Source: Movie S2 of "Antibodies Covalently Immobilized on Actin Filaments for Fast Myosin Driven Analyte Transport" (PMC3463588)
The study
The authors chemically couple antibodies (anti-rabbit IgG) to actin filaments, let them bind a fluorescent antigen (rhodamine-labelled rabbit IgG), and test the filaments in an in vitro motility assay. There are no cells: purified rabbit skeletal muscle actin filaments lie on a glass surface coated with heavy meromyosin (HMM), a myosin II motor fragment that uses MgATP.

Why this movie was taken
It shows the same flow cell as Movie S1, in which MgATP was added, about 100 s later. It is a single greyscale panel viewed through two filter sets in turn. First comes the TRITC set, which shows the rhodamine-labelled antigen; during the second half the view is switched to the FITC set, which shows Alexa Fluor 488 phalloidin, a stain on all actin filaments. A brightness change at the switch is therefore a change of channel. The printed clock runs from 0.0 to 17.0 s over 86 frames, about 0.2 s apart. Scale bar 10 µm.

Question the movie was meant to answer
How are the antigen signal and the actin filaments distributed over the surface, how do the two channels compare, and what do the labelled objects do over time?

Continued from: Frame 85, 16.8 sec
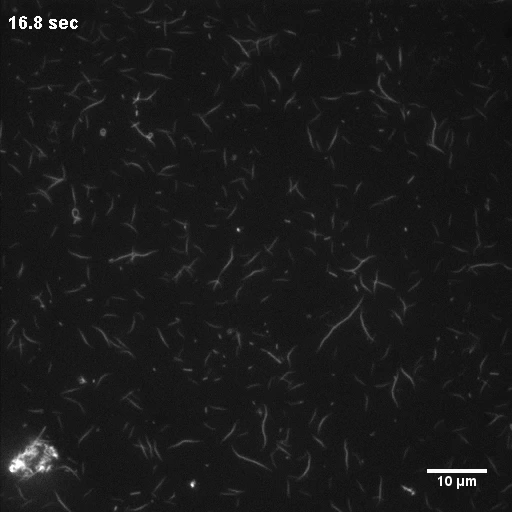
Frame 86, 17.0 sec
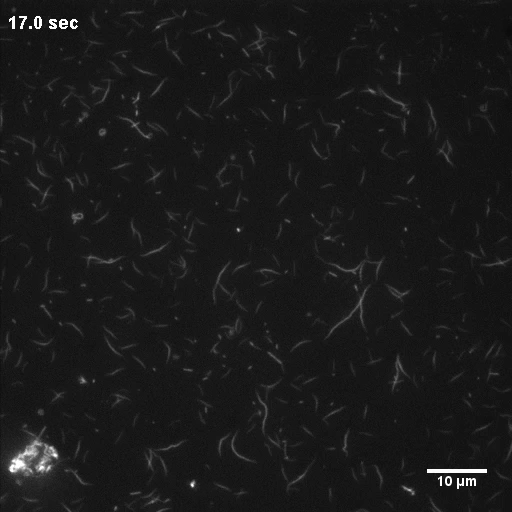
The HMM heads are still sliding actin at about 10 µm/s as the record ends: the long lower-field filament draws its tail forward about 2 µm in 0.2 s. Left of mid-field, a long overlapped line of actin comes apart into two sliding pieces, another contact that made no lasting link.

The filament in the upper left field pulls clear of the fixed rod. Its front is now about 6 µm beyond, and only its curled tail end remains at the rod, so the loop was a passing buckle. The ring beside it remains closed. The pinned loop in the left mid-field loses its straight arm and becomes a compact, sideways ring in the same place. The arm could have been reeled in, but a similar filament now lies about 2 µm farther from the loop, so what I called its arm may have been a passing filament.

The mass's lobes and shaft hold; a new strand meeting the shaft's base is probably passing. Overall, most actin moves, with or without detectable antigen. Cargo-bearing filaments keep pace, while the fixed antigen lies largely on actin fragments that do not move.

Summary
HMM heads anchored to the glass cycle on MgATP and slide actin filaments, some carrying rhodamine-IgG probably held by their coupled antibodies. From 0 to 10.4 s only antigen was visible. A few faint streaks slid at about 9–13 µm/s, one for about 20 µm (4.4–6.6 s), and turned without losing visible cargo, while most bright puncta stayed fixed. One antigen-bearing fragment slid in, stopped at 6.0 s, moved again and stopped at 7.4 s; an actin rod at that place left by 14.2 s. From 10.8 s phalloidin showed about two hundred filaments. Outside the edge mass, roughly four-fifths of the actin stain was moving, at similar speeds. The edge cluster proved to be a dense actin mass about 8 µm across. Rears followed fronts through corners that stayed put on the glass (11.6–15.6 s), so the leading tip probably chooses the path and the heads hold the rest to it. Most filaments separated after crossing. From 11.2 s onward a few filaments wound into rings about 1 µm across. One coiled at 13.6–13.8 s and slid out straight at 15.4–15.6 s; another stayed pinned from 14.8 to 17.0 s.

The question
Antigen is sparse, in puncta, faint streaks and the edge cluster (0.0–10.4 s), while actin is spread across the whole field (10.8–17.0 s). The two channels agree best where nothing moves: of the 40 brightest antigen puncta outside the mass, more than half, including the brightest, lie on actin that stays put, where chance would give about one. Fixed antigen is therefore largely cargo on stuck actin fragments; the rest may be on glass. The mass appears in both channels, but its antigen is spotty and its actin dense. Most filaments move, and antigen streaks keep pace with them, so bound cargo need not stop sliding. Apart from the fragment that stopped, moving filaments cannot be matched between channels viewed in turn. The fraction carrying antigen remains unknown, because motion dims a moving label, and fewer streaks are detectable than in Movie S1, perhaps through bleaching or loss of antigen.

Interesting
1. Sliding filaments coil into rings and uncoil again. The stain of a ring was close to that of the filament before and after, so I am fairly sure these are coils and not particles. Whether the tip is pinned or merely meets its own tail is less clear. In related work a filament carrying two quantum dots rotated for 164 s, apparently about one of them (PMC3578877), so cargo can act as a pivot. Faster imaging with and without coupled antibody or added inactive heads would test this.

2. Much fixed antigen lies on stuck actin. Cargo may snag fragments on the glass, or inactive heads may hold them regardless of cargo and make their label easier to see. With streptavidin or quantum dots as cargo, fewer filaments moved while those that slid smoothly kept their speed (PMC3578877). Simultaneous two-colour imaging would show whether antigen load predicts stopping.

3. The actin mass did not travel although filaments slid at its edge, and its antigen cluster was absent from the same field in Movie S1, so it landed or assembled within about 100 s. Opposing polarities may cancel, antigen may cross-link it, or it may be stuck to the glass. Compare masses with and without antigen, and use single-armed Fab fragments.

4. Antigen streaks and filaments both slid at about 10–13 µm/s. The related study reported 2–10 µm/s over 21–29 °C (PMC3578877), so warm conditions could explain this. I am fairly sure that the two speeds are similar, less sure of the absolute values.

